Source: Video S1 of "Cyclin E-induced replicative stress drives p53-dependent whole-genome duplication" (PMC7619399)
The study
The authors use human cell lines with doxycycline-inducible cyclin E1 to study how raised cyclin E affects DNA replication and cell cycle progression, and how DNA content changes.

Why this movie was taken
It accompanies the time-lapse imaging of U2OS (osteosarcoma) cells carrying inducible cyclin E1, FUCCI(CA)2 and H2B-mTurquoise, with and without cyclin E expression. Phase contrast (grey) is merged with FUCCI: mCherry-Cdt1 fragment (red) and mVenus-geminin fragment (green). Red only is read as G1, green only as S, and both (yellow) as G2. The H2B channel does not appear to be shown. Widefield, 20x objective, one image every 20 min. The printed clock reads 24:00:00 in the first usable frame and about 96:00:00 in the last (h:min:s); its zero is not stated. Single panel. The frame count suggests two clips in succession, perhaps control then doxycycline, with the clock restarting; this is not confirmed. Scale bar unlabelled, length not stated.

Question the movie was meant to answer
How do individual cells progress through the cell cycle over several days, and does this differ with cyclin E expression?

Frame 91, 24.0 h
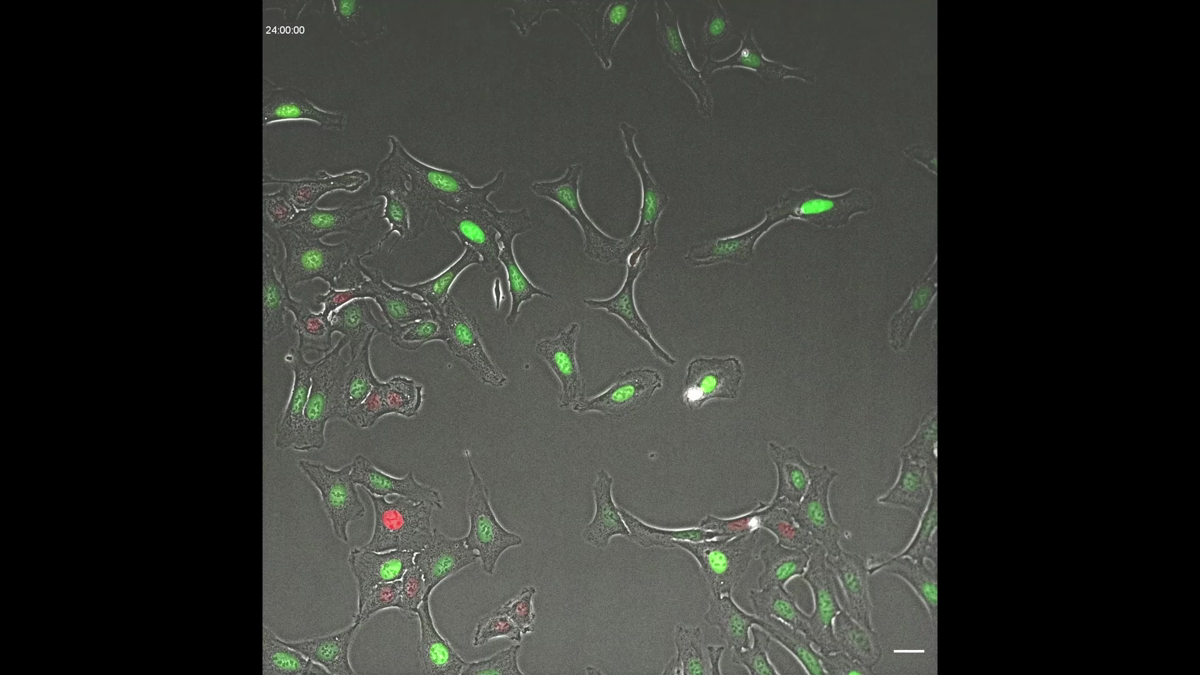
These U2OS cells report their own cell-cycle position through two nuclear protein fragments that are destroyed at different times. APC/C-Cdh1 degrades the geminin fragment from late mitosis through G1. CRL4-Cdt2 degrades the Cdt1 fragment on replicating DNA, so Cdt1 alone marks G1, geminin alone marks S, and both together mark G2 until division. Cyclin E1 normally rises in late G1 and activates CDK2, which helps inactivate Rb and fire replication origins. Raising it is known to hasten S entry and cause replication stress, and the experiment asks how cells then progress. The opening card labels these cells as the control, so cyclin E1 has not been induced here.

The population is asynchronous but weighted toward geminin: about four nuclei in five carry it without obvious Cdt1, at levels from faint to intense, probably because the reporter accumulates from S into G2, although expression also varies between cells. The fewer Cdt1-positive G1 cells often sit as small adjacent pairs, probably recently born sisters. One larger, solitary cell has a far stronger Cdt1 signal, which could mean a long G1 or simply high reporter expression. Clear double-positive G2 nuclei are hard to find. The cells are spread, attached and sparse, so crowding should not yet limit proliferation. A bright, compact body against one geminin-positive cell may be a dying cell, but a single frame cannot settle that.

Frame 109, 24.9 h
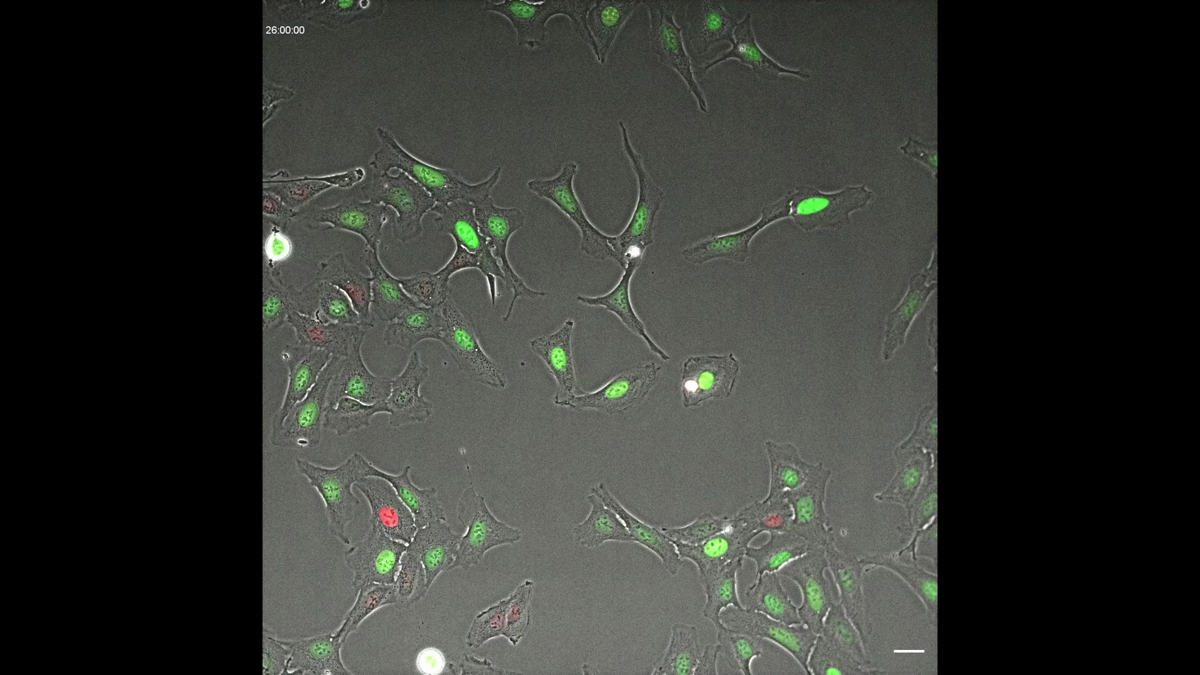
Over these two hours by the printed clock, cells cross both main FUCCI boundaries. A geminin-positive cell in the left-hand cluster narrows, rounds by 24:40 and separates into two daughters by 25:20. They then flatten and show weak Cdt1 signal with little geminin, as expected once APC/C clears geminin and Cdt1 can accumulate. Two more geminin-positive cells round up later. In the one at the left edge, geminin first spreads out of the nuclear outline, probably as the nuclear envelope breaks down.

In the cluster's lower Cdt1-positive pair, one cell loses Cdt1 by 24:40 and its neighbour by 25:20. Geminin then appears faintly in the first, consistent with CRL4-Cdt2 destroying Cdt1 as replication starts. If these are sisters, they enter S at different times. The strongly Cdt1-positive cell remains in G1.

The dividing cells showed little visible Cdt1 beforehand, so in this clip geminin alone covers G2 as well as S.

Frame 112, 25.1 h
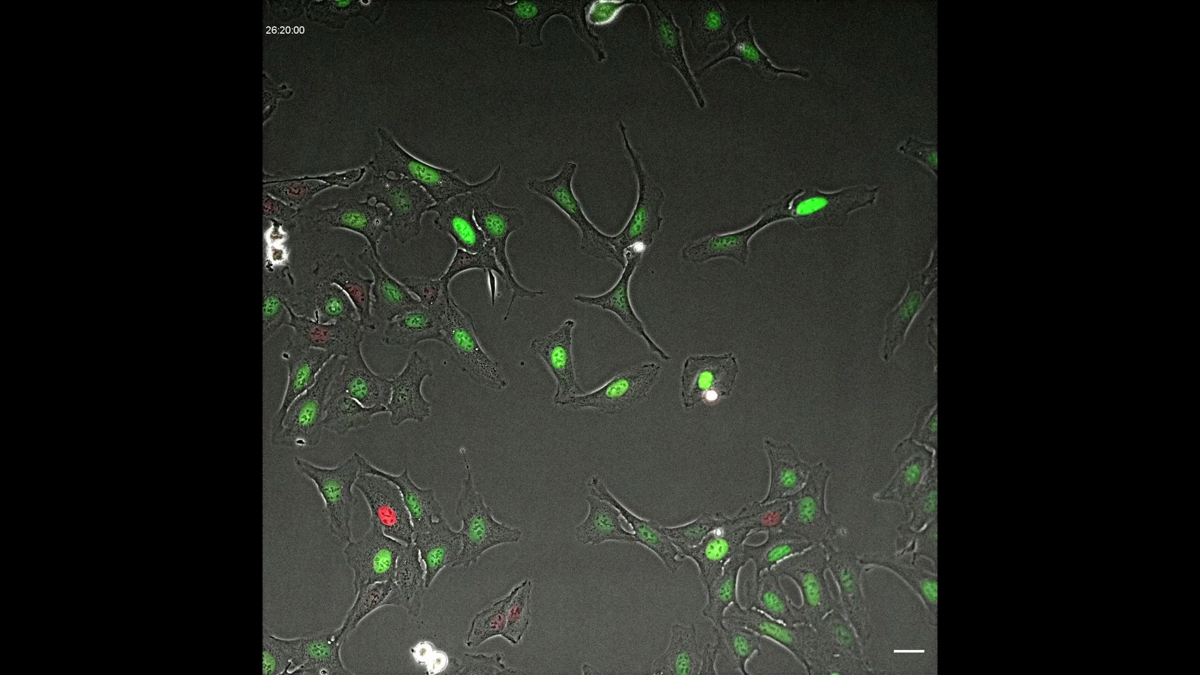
The two rounded cells noted earlier, at the left edge and the bottom, have now most likely left metaphase and begun to divide. Within one 20-minute interval each turns from a single geminin-filled sphere into a lobed, paired body with almost no geminin signal. Geminin is normally destroyed from anaphase onset, when APC/C, first with Cdc20 and then Cdh1, also removes securin and cyclin B. Losing the reporter as the cell splits therefore fits mitotic exit. The lobes are irregular, probably from the cortical blebbing common in cytokinesis. Death by fragmentation is less likely but needs the daughters to reattach before it can be excluded.

Meanwhile a geminin-positive cell at the top edge pulls in and rounds, and its geminin spreads through the cell body, suggesting it has entered mitosis with its nuclear envelope broken down.

The bright body on the solitary geminin-positive cell shifts around its nucleus while that cell stays spread, so it is probably loosely attached debris or a dead cell. Elsewhere, FUCCI states barely change.

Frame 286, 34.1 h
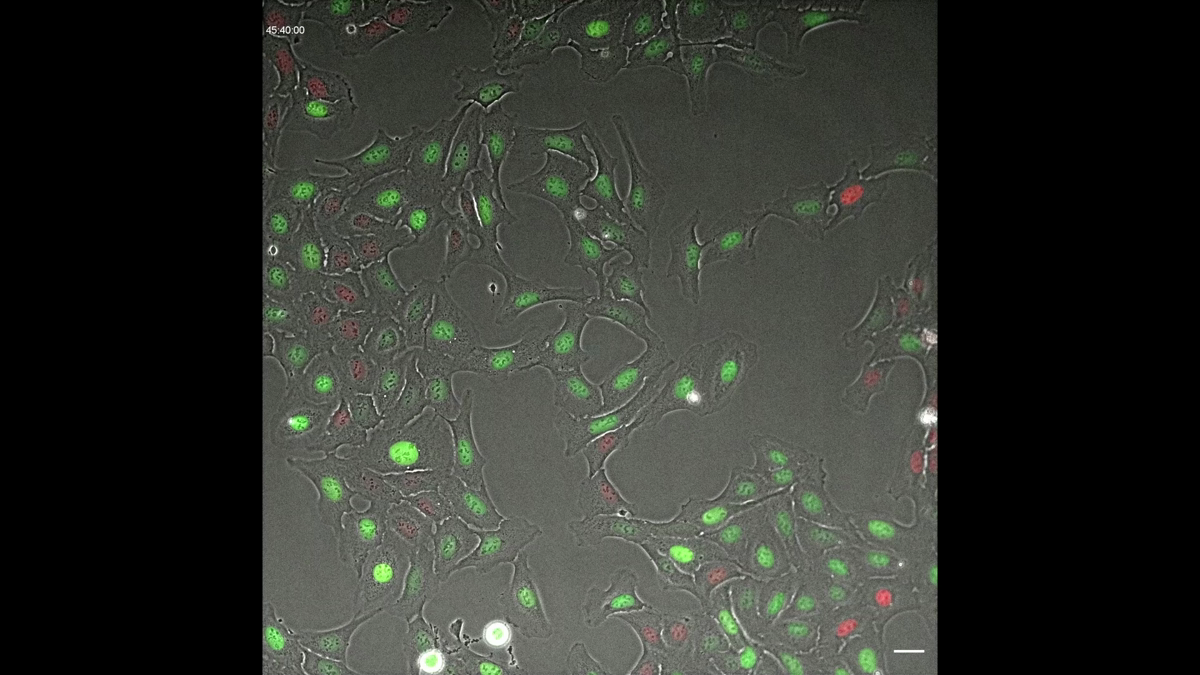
Over about 19 h by the printed clock, this uninduced population has gone through many productive divisions and doubled, from about 65 to 134 nuclei, filling its gaps while staying asynchronous, so cycling is broadly unimpeded. The solitary geminin-positive cell rounds by 32:40 and has two Cdt1-positive daughters by 33:00. One has lost Cdt1 by 38:40 and the other by 39:20, and both carry geminin by 42:20, a G1 of about 6 h. The intensely geminin-positive cell to its upper right divides by 39:20, but by 45:40 only one daughter is still Cdt1-positive, suggesting sister G1 lengths differ.

Bright geminin mothers yield bright Cdt1 daughters, so intensity probably follows inherited reporter expression more than phase length. The strong Cdt1 cell turns double-positive at 29:40, then geminin-only. That sequence fits G1/S crossing, not G2, and the cell becomes the large geminin-positive nucleus still undivided at 45:40, some 15 h later.

Attached Cdt1-positive cells replace the earlier lobed bodies, favouring division over death.

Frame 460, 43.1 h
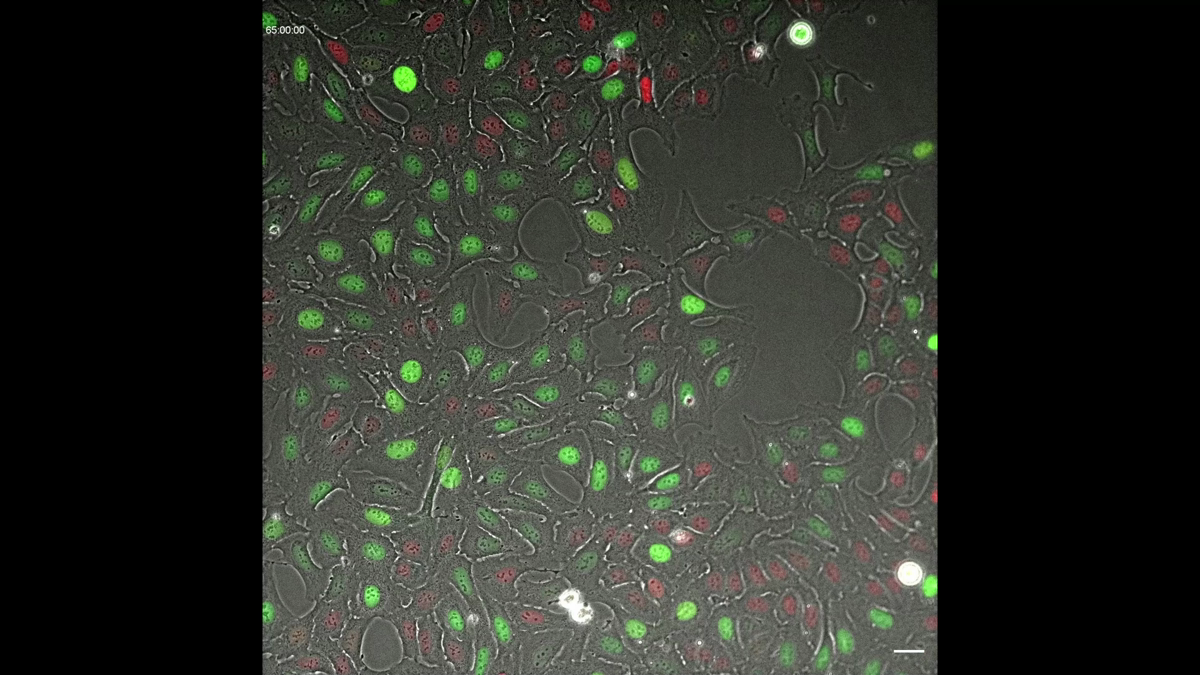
These cells are still cycling asynchronously and productively, and most of them pass through mitosis quickly. Of the two sisters born at about 33:00, one begins to retract at 52:00 and divides by 52:40, and the other has divided by 53:40, giving both a cycle of about 20 h. The upper pair keeps Cdt1 at 58:40 but has lost it by 60:20 and carries geminin by 61:40, so G1 is again about 6 h. The large-nucleus cell rounds by 48:40 and by 49:20 has divided into two strongly Cdt1-positive daughters, so its long S and G2, about 18 h, still ended productively.

In the lower-right cluster, mostly geminin-positive cells give way to mostly Cdt1-positive ones, a local wave of divisions probably among relatives. With the sheet nearly closed, crowding might begin to lengthen G1, but this is unproven.

One cell there departs from the pattern: rounded by 52:00, it is still round and undivided at 65:00, suggesting mitotic arrest or death. Beside the upper gap, two large geminin-positive nuclei start to accumulate Cdt1 at about 56:00 to 58:00 and both reporters keep rising to 65:00, so G2 is now clearly visible.

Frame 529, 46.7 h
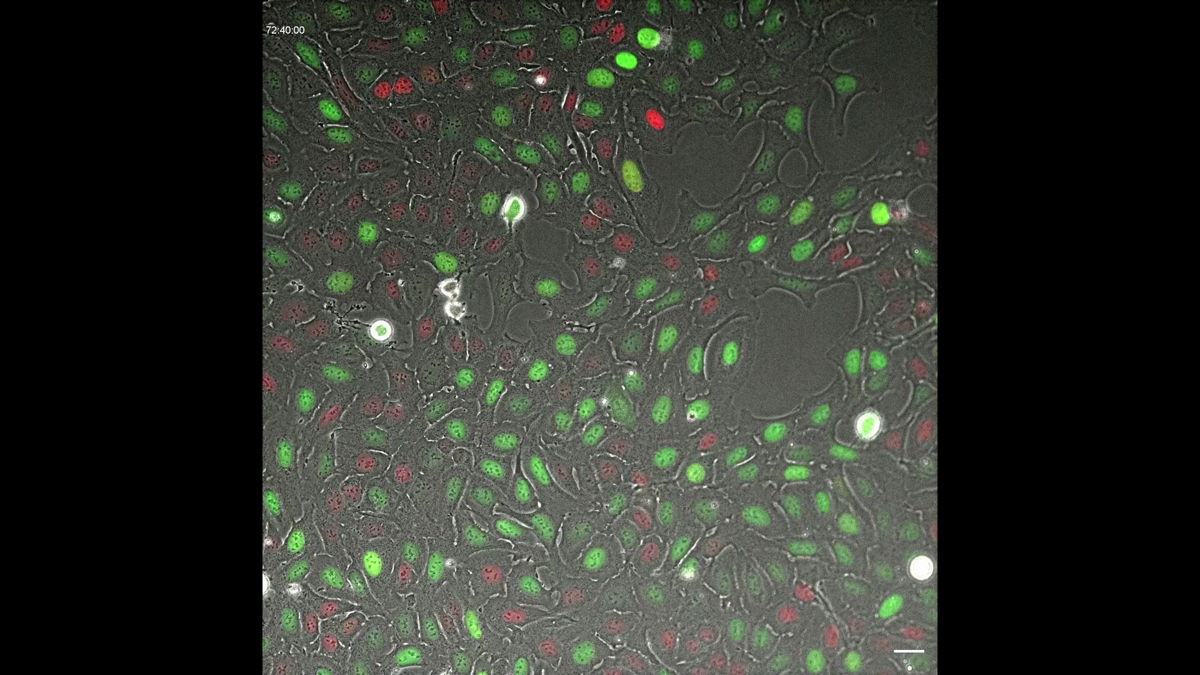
These cells pass through another local wave of division, now on the left, while the lower-right cluster, mostly in G1 at 65:00, regains many geminin-positive nuclei. On the left, many geminin-positive cells round up around 67:40, and Cdt1-positive pairs are common there by 72:40. The lower-right cells entering S in a nearly closed sheet argue against a general block by crowding, though they do not exclude a modest G1 delay.

Of the two double-positive cells beside the upper gap, one rounds by 69:20 and leaves two Cdt1-positive daughters by 70:00, after roughly 11 to 13 h of G2. The other is still undivided at 72:40, so its G2 has lasted at least 14 h, perhaps through checkpoint delay. The large, intensely geminin-positive cell at upper left rounds by 70:40 and becomes two strongly Cdt1-positive cells by 72:20, again matching bright mothers to bright daughters.

The lower-right cell, round since 52:00, still has not divided, making death more likely than ordinary mitosis.

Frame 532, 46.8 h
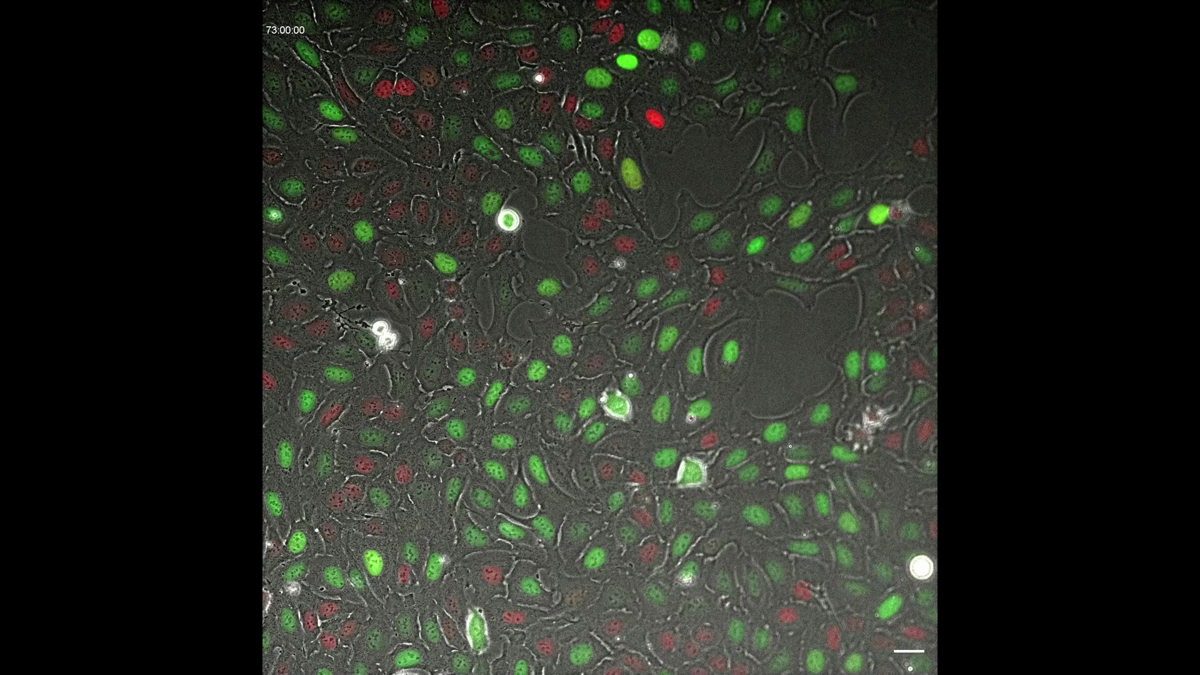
Several of these cells are caught at successive steps of mitosis, and the order shows how fast entry and exit run. In one mid-field cell, geminin was already spread beyond the nucleus while the cell lay flat; now the cell has retracted around it. The nuclear envelope therefore probably broke down before rounding was complete. Its brighter signal need not mean new geminin, since a thicker cell stacks more reporter in widefield. Two other geminin-positive cells, right of centre and near the bottom, are also pulling in.

At the exit end, the round cell at left has become two adjoining bodies with almost no geminin, fitting APC/C activation at anaphase. The refractile pair above it has flattened into two small nuclei with weak Cdt1, so reattachment and early Cdt1 recovery can be visible within 20 minutes.

The round geminin-positive cell at lower right is now a ragged, blebbing body without geminin, so violent cytokinesis or death is possible. The remaining double-positive cell is still undivided.

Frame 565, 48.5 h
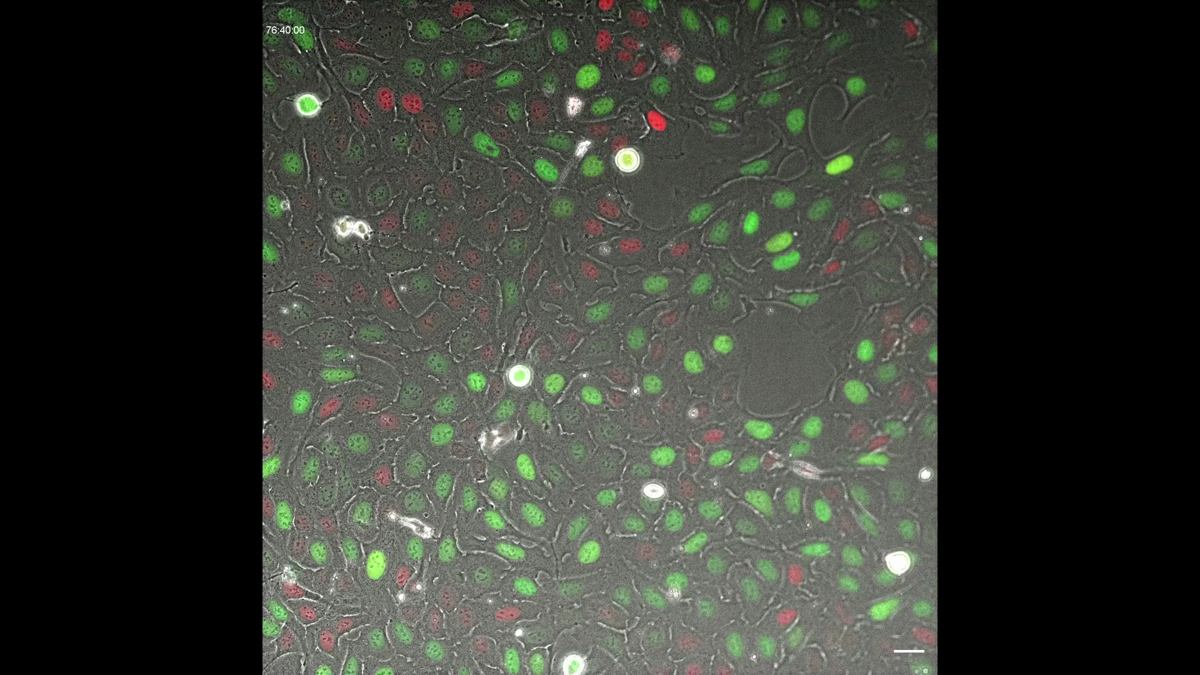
Most of these cells still complete mitosis within about an hour, which makes slower outcomes stand out. The mid-field cell that was retracting at 73:00 has two spreading, weakly Cdt1-positive daughters by 73:40. Near the large right-hand gap, another cell rounds by 75:20 and its daughters have flattened by 76:00.

The double-positive cell finally enters mitosis: its reporters spread through the cell body at 74:40 and it is round by 75:00, after at least 15 h in G2. Its G2 delay has therefore ended, though not yet in division. It is still a single round cell at 76:40, holding both reporters. Retained geminin suggests APC/C has not been fully activated, probably through the spindle checkpoint, perhaps because of unresolved DNA damage or attachment errors.

Above and left of it, two slender, attached cells, at least one of them Cdt1-positive, collapse by 73:20 into refractile bodies that never re-spread. They did not round up from geminin-positive mothers, so they are more likely dying than newly divided. The lower-right cell, round since 52:00, has an irregular outline and no division, further favouring death.

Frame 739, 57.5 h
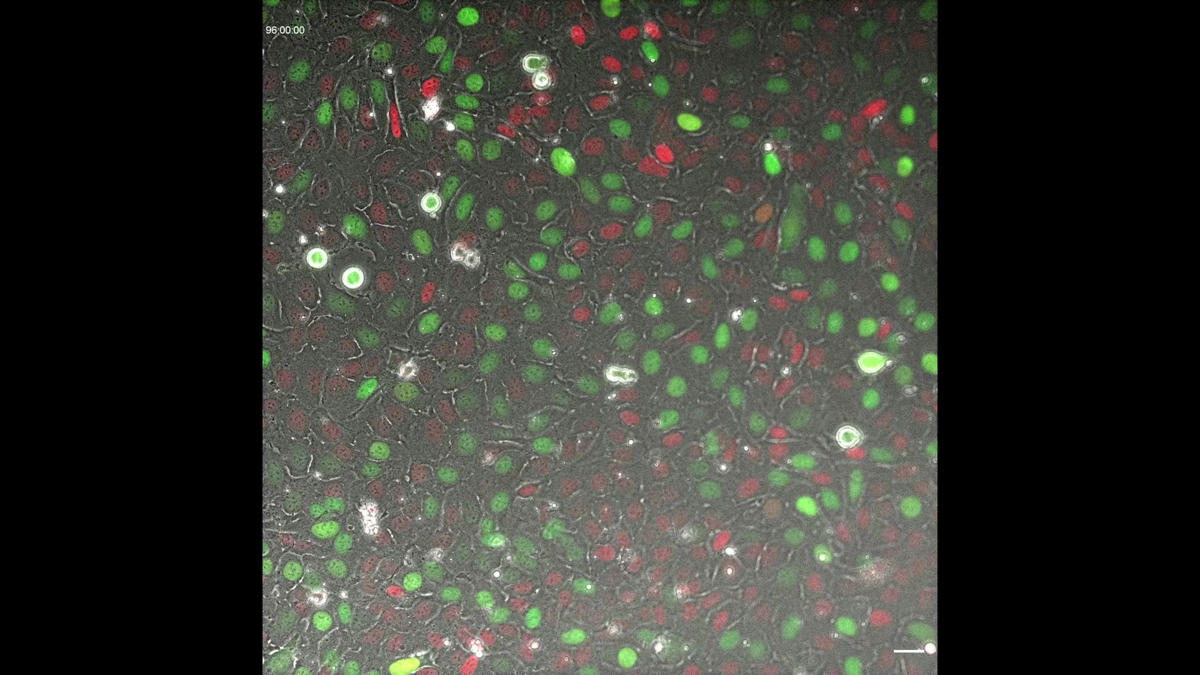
These cells keep cycling until the sheet is continuous: the right-hand gaps close by about 83:00, nuclei rise from about 290 to 460, and three rounded, geminin-filled cells at left are in mitosis at 96:00. Cdt1-only nuclei become commoner, from a little over a third to more than half. Recent divisions could explain this, as could crowding lengthening G1.

The delayed mitotic cell shows that mitosis can fail without induced cyclin E1. After about 4 h round, it loses geminin between 78:40 and 79:00 and pulls into lobes, but by 80:20 it has spread around one large Cdt1-positive nucleus that stays single. Mitotic slippage or failed cytokinesis would explain this. A geminin-positive neighbour pressed against it divides normally at 80:20.

Individual timing varies widely. The brightest Cdt1-positive cell near the former upper gap stays in G1 for all 19 h, so G1 can greatly outlast the few hours seen in others. A large double-positive cell at lower left also persists undivided throughout, suggesting prolonged G2 arrest. The lower-right cell, round since 52:00, collapses at about 84:00 to 85:00 into a diffuse remnant, so a long mitotic arrest most likely ended in death.

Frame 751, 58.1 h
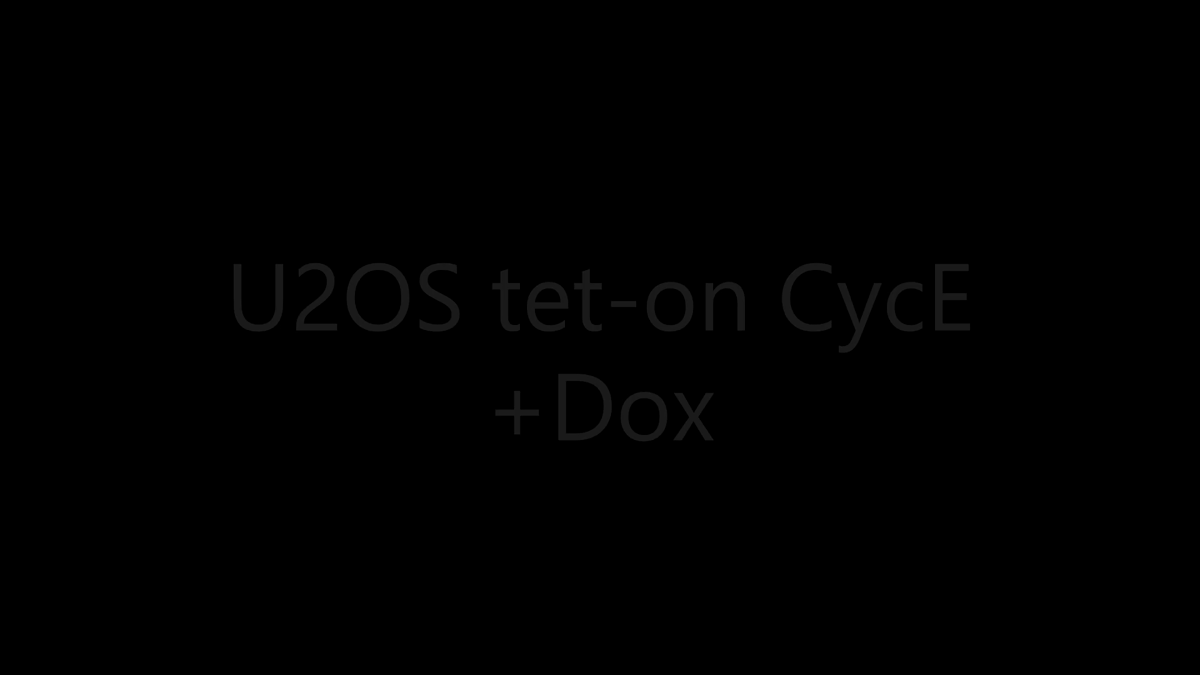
No cells are visible here. A title card announces the same U2OS tet-on cyclin E line with doxycycline, so the cells followed to 96:00, which carried a control card, are its uninduced counterpart. Their cycle of about 20 h in two tracked sisters, G1 of about 6 h and mostly quick mitoses become the baseline.

The exceptions belong to that baseline too. The long-lived double-positive cells, one failed mitosis and one death after mitotic arrest are background behaviour of this line and need not involve induced cyclin E, although a leaky promoter could contribute.

With doxycycline, the Tet-responsive activator should switch on cyclin E1 and raise CDK2 activity. In other work this shortens G1 and stresses replication. The useful tests are whether Cdt1-only phases shorten, whether geminin-positive or double-positive phases lengthen, and whether geminin disappears without division, which would suggest mitosis was skipped and DNA content doubled.

